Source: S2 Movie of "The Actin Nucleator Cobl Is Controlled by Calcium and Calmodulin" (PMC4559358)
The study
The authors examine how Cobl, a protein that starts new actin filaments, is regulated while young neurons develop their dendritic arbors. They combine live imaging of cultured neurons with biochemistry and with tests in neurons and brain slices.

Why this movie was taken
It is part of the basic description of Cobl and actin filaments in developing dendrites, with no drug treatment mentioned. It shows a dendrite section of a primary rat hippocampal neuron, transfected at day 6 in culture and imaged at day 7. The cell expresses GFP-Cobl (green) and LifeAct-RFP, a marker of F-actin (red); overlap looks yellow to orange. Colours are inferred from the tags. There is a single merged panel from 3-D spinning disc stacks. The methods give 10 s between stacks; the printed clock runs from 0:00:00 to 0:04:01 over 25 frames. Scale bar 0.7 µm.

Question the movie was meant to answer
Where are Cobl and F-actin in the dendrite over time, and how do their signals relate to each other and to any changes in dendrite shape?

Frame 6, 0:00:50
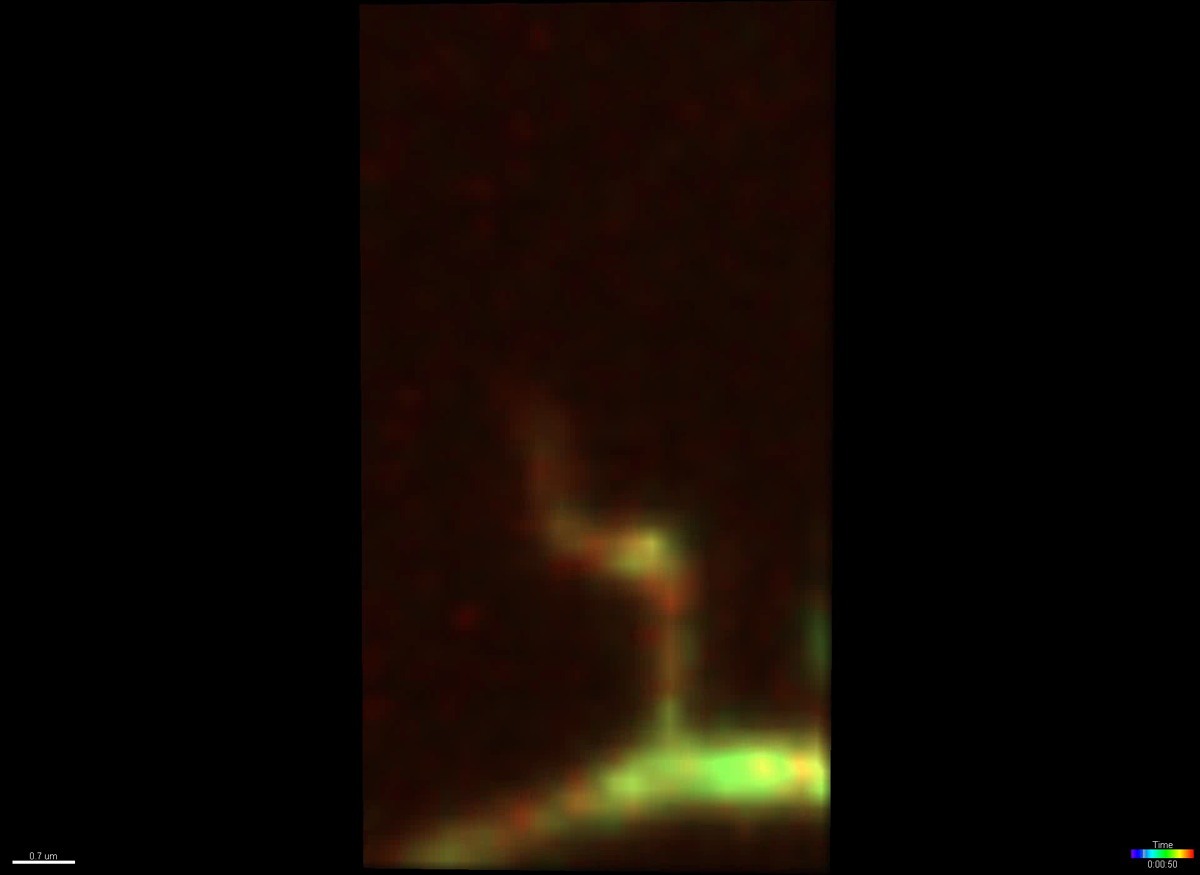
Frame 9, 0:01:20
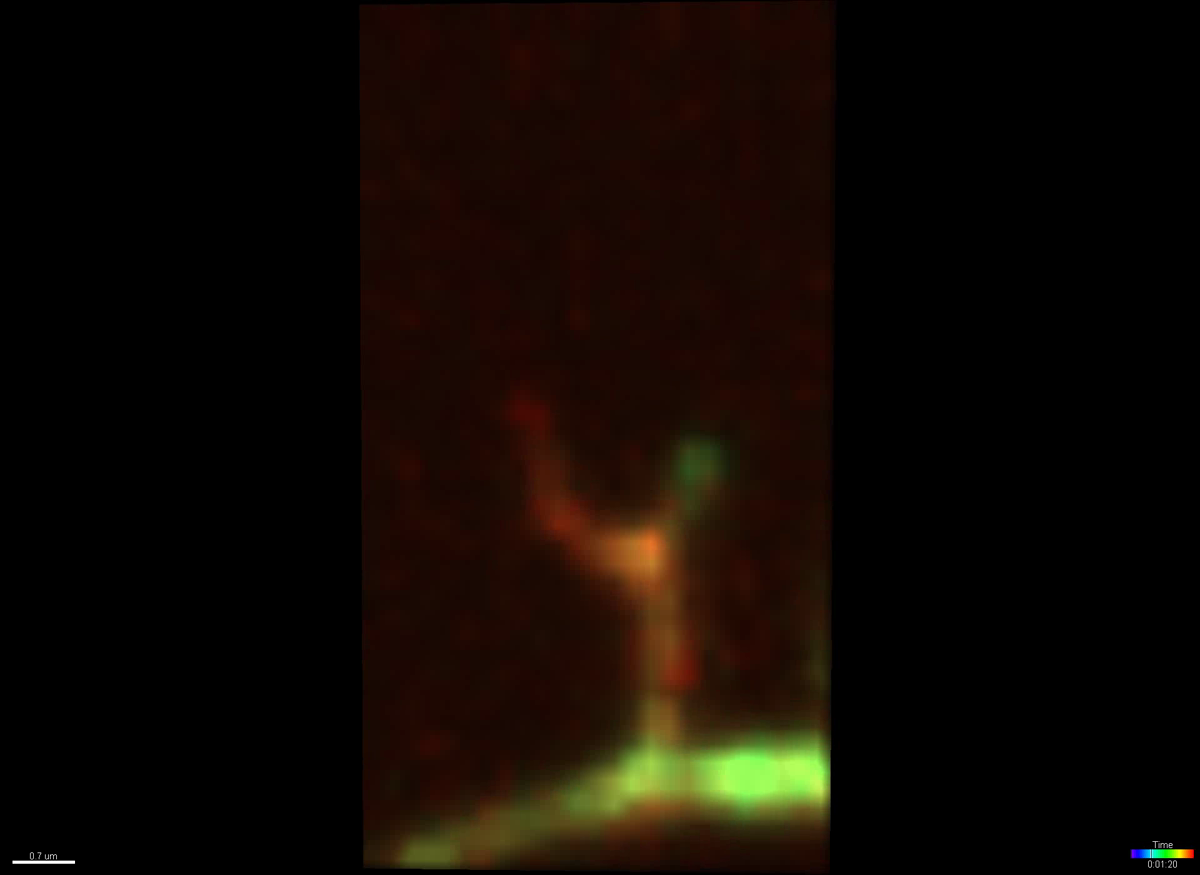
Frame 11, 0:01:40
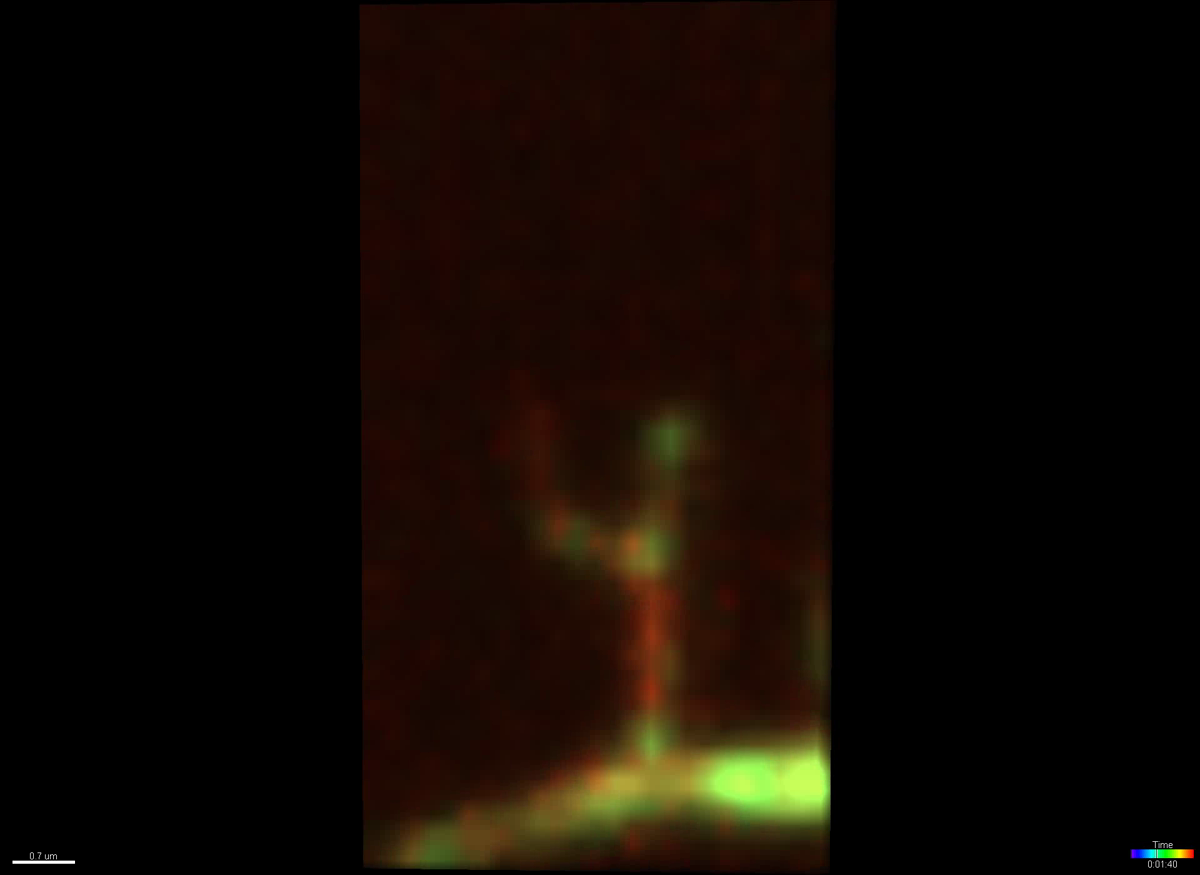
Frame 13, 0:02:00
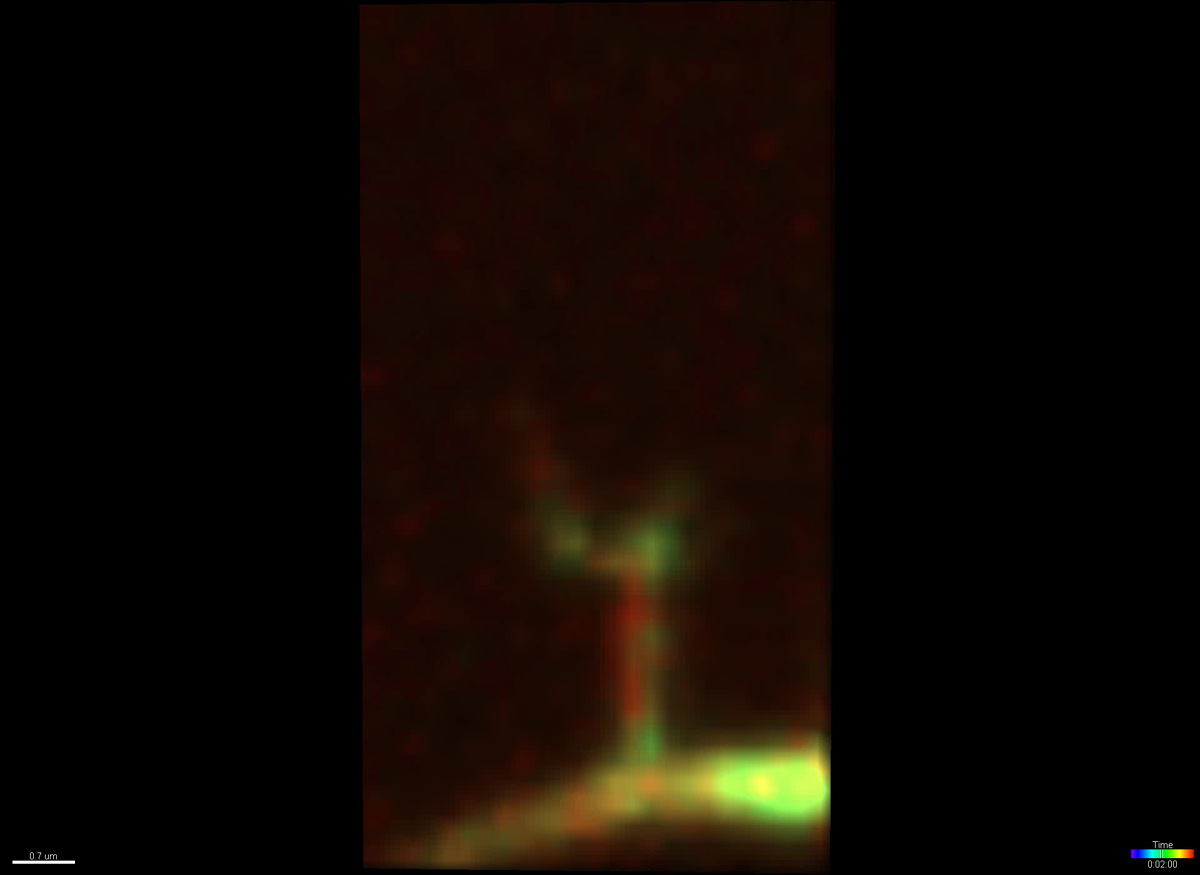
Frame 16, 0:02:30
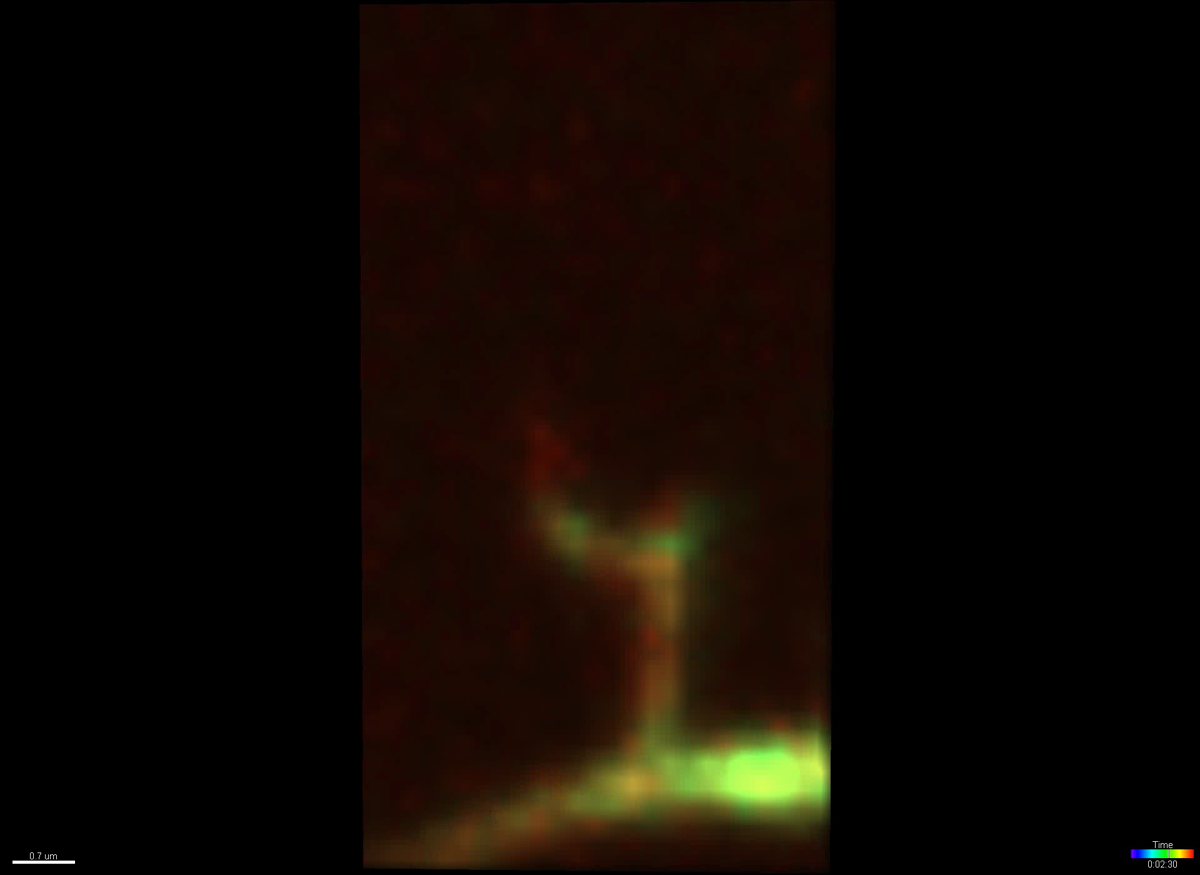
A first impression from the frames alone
Cobl stays concentrated at the tip of the arm through growth, stall and early retraction, so tip enrichment is not only a moving-tip artefact. Seen: Cobl marks the end of the new arm at 1:20 (growth), 1:30 to 1:40 (stall) and 1:50 (retraction), with little F-actin at the end each time. At 3:00 the swinging arm appears as an F-actin image on the side it came from and a Cobl image on the side it is moving to, so F-actin was probably imaged before Cobl. That order would falsely put Cobl ahead in a growing arm, but in a retracting arm it should put F-actin ahead. The Cobl-only end during retraction therefore argues for real tip enrichment. A nucleator held at a tip with few detectable filaments is unexpected if it simply rides on the filament core. Membrane binding, or Cobl on filaments that LifeAct shows poorly, are guesses.

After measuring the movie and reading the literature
Actin-starter Cobl briefly dots one branch tip
In one arm of one cell, a bright dot of the actin-starting protein Cobl sat near the end of a new side-branch for about 30 seconds as it grew, paused and began to shrink, but the actin marker was there too and the apparent lead of Cobl over actin is largely what recording the two colours seconds apart would give.

A side arm grows from the elbow of a dendritic protrusion, stalls, shrinks and grows again. The first reader saw Cobl at its tip with little F-actin, and argued that a Cobl-only end in retraction rules out a timing artefact.

That key test failed. Only one retraction frame, 1:50, can be scored (n = 1), and there the F-actin outline reaches further than Cobl (107 v 89 px at the lowest threshold; red ahead at all three), as red-first recording predicts. LifeAct at the spot is close to the shaft level. The frame offered against the delay therefore fits it.

The Cobl spot itself is in the pixels. In frames 9-12 Cobl is 1.35-1.90 times mid-arm by aperture while LifeAct is 0.52-1.03. I then aligned each colour to its own tip, so that a lag cannot shift one profile against the other. Cobl's end ratio exceeds LifeAct's in 10 of 11 scoreable frames, but is a clear peak (at least 1.25) in only 5 of 11; LifeAct peaks in 1 of 11. Frame 10 is not a peak by this method, and the stall-frame excess is 1.3-1.8 fold depending on method. All frames come from one arm.

It does not repeat clearly: 0 of 3 other movies. In S3 Cobl beats calmodulin at the tip in 4 of 7 frames and loses in 3 of 7, and calmodulin binds Cobl, so it is no neutral control. S4's longest arm has a Cobl-poor end at frames 50 and 52; S1 shows occasional spots with no second colour.

Red-first order is inferred. The offset follows tip velocity at the lowest threshold (Pearson 0.81), but at the middle one it is only 0.19 with an interval including zero, and the estimated 5 s exceeds the longest summed exposure for one colour. Red-first also gives a smoother track, and Methods list one camera.

The best reading is a passing Cobl focus near one tip, plus a delay. What holds it there is untested; swelling is not excluded.

Fig 1E prints this recording with green ends at 1:20 and 1:40, and S4 Fig shows greener ends too, without comment in the passages read, which stress the base. S13 Fig shows no obvious tip spot. The nearest known result opened is EVL at dendritic filopodia tips, with ENA followed through retraction in growth cones. What is left as new is only the protein, in one arm.

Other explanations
1) Delay artefact only (about 15%): explains the leading edge in growth, the split arm at 3:00 and red ahead at 1:50. Against: own-tip alignment still leaves Cobl above LifeAct in 10 of 11 frames, and at the stall the edges nearly coincide. Shape change between exposures is not fully removed.
2) Swelling or projection effect (about 10%): needs a volume marker, absent in this movie. Against: LifeAct shows little rise (1.0-1.14 at frame 11). For: in S3 CaM also peaks at the tip in 3 of 7 frames, so part of a tip spot may be general. Not excluded.
3) Standing tip complex through growth, stall and retraction (about 15%): for, 4 of 4 frames 9-12 by aperture and returns at 20 and 23. Against: clear peak in only 5 of 11 frames, lost in 13-16, one retraction frame, no clear repeat in S3, and a Cobl-poor arm end in S4 (Cobl/membrane about 0.05-0.3 distally at frames 50-52, 0.4-0.8 nearer the base).
4) Filaments LifeAct sees poorly: untested; LifeAct is detectable at the spot.

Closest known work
Nearest known: PMC9998662 (opened at keyword passages): EVL, an actin elongation factor, enriches at dendritic filopodia tips and drives motility. Same structure; different protein, and with functional tests.
PMC5626553 (opened at keyword passages): ENA at Xenopus growth-cone filopodia tips followed through extension and retraction with a membrane marker; some filopodia show no link between tip ENA and movement. Closest in logic.
PMC4559358 (opened): same recording; green ends visible in Fig 1E, not discussed in the passages read.
PMC8282341 (opened at keyword passages): Cobl-like and syndapin I at protrusion bases; syndapin I usually not at the tip. Speaks against a syndapin-held tip pool.
PMC4559444 (opened at keyword passages): commentary, Cobl before F-actin at branch sites.
PMC10046779 (abstract only): FMNL2 at growing filopodia tips.
Left as new: only that the protein is Cobl, in one arm. No Cobl-at-tip paper found in the searches made; closed-access papers not checked.

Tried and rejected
Cross-correlation registration: shifts ran to the search limit on line-like structures; discarded, so a small fixed channel shift is not excluded. First polar tip/mid ratio: unstable on short or dim arms, and red and green were both measured at green's tip. S4 swinging arm: colours split but fits either order; frames 41 and 43 look like blends. S3 tracing in a check failed on green in frames 18 and 23 and was redone with gap tolerance in a check. My earlier reading by eye of a Cobl tip spot in S3 frame 21 is withdrawn: its own-tip ratio is 0.90 v 1.18 for CaM. Simultaneous imaging, free-GFP tips, a volume marker and channel-order metadata cannot be obtained here.

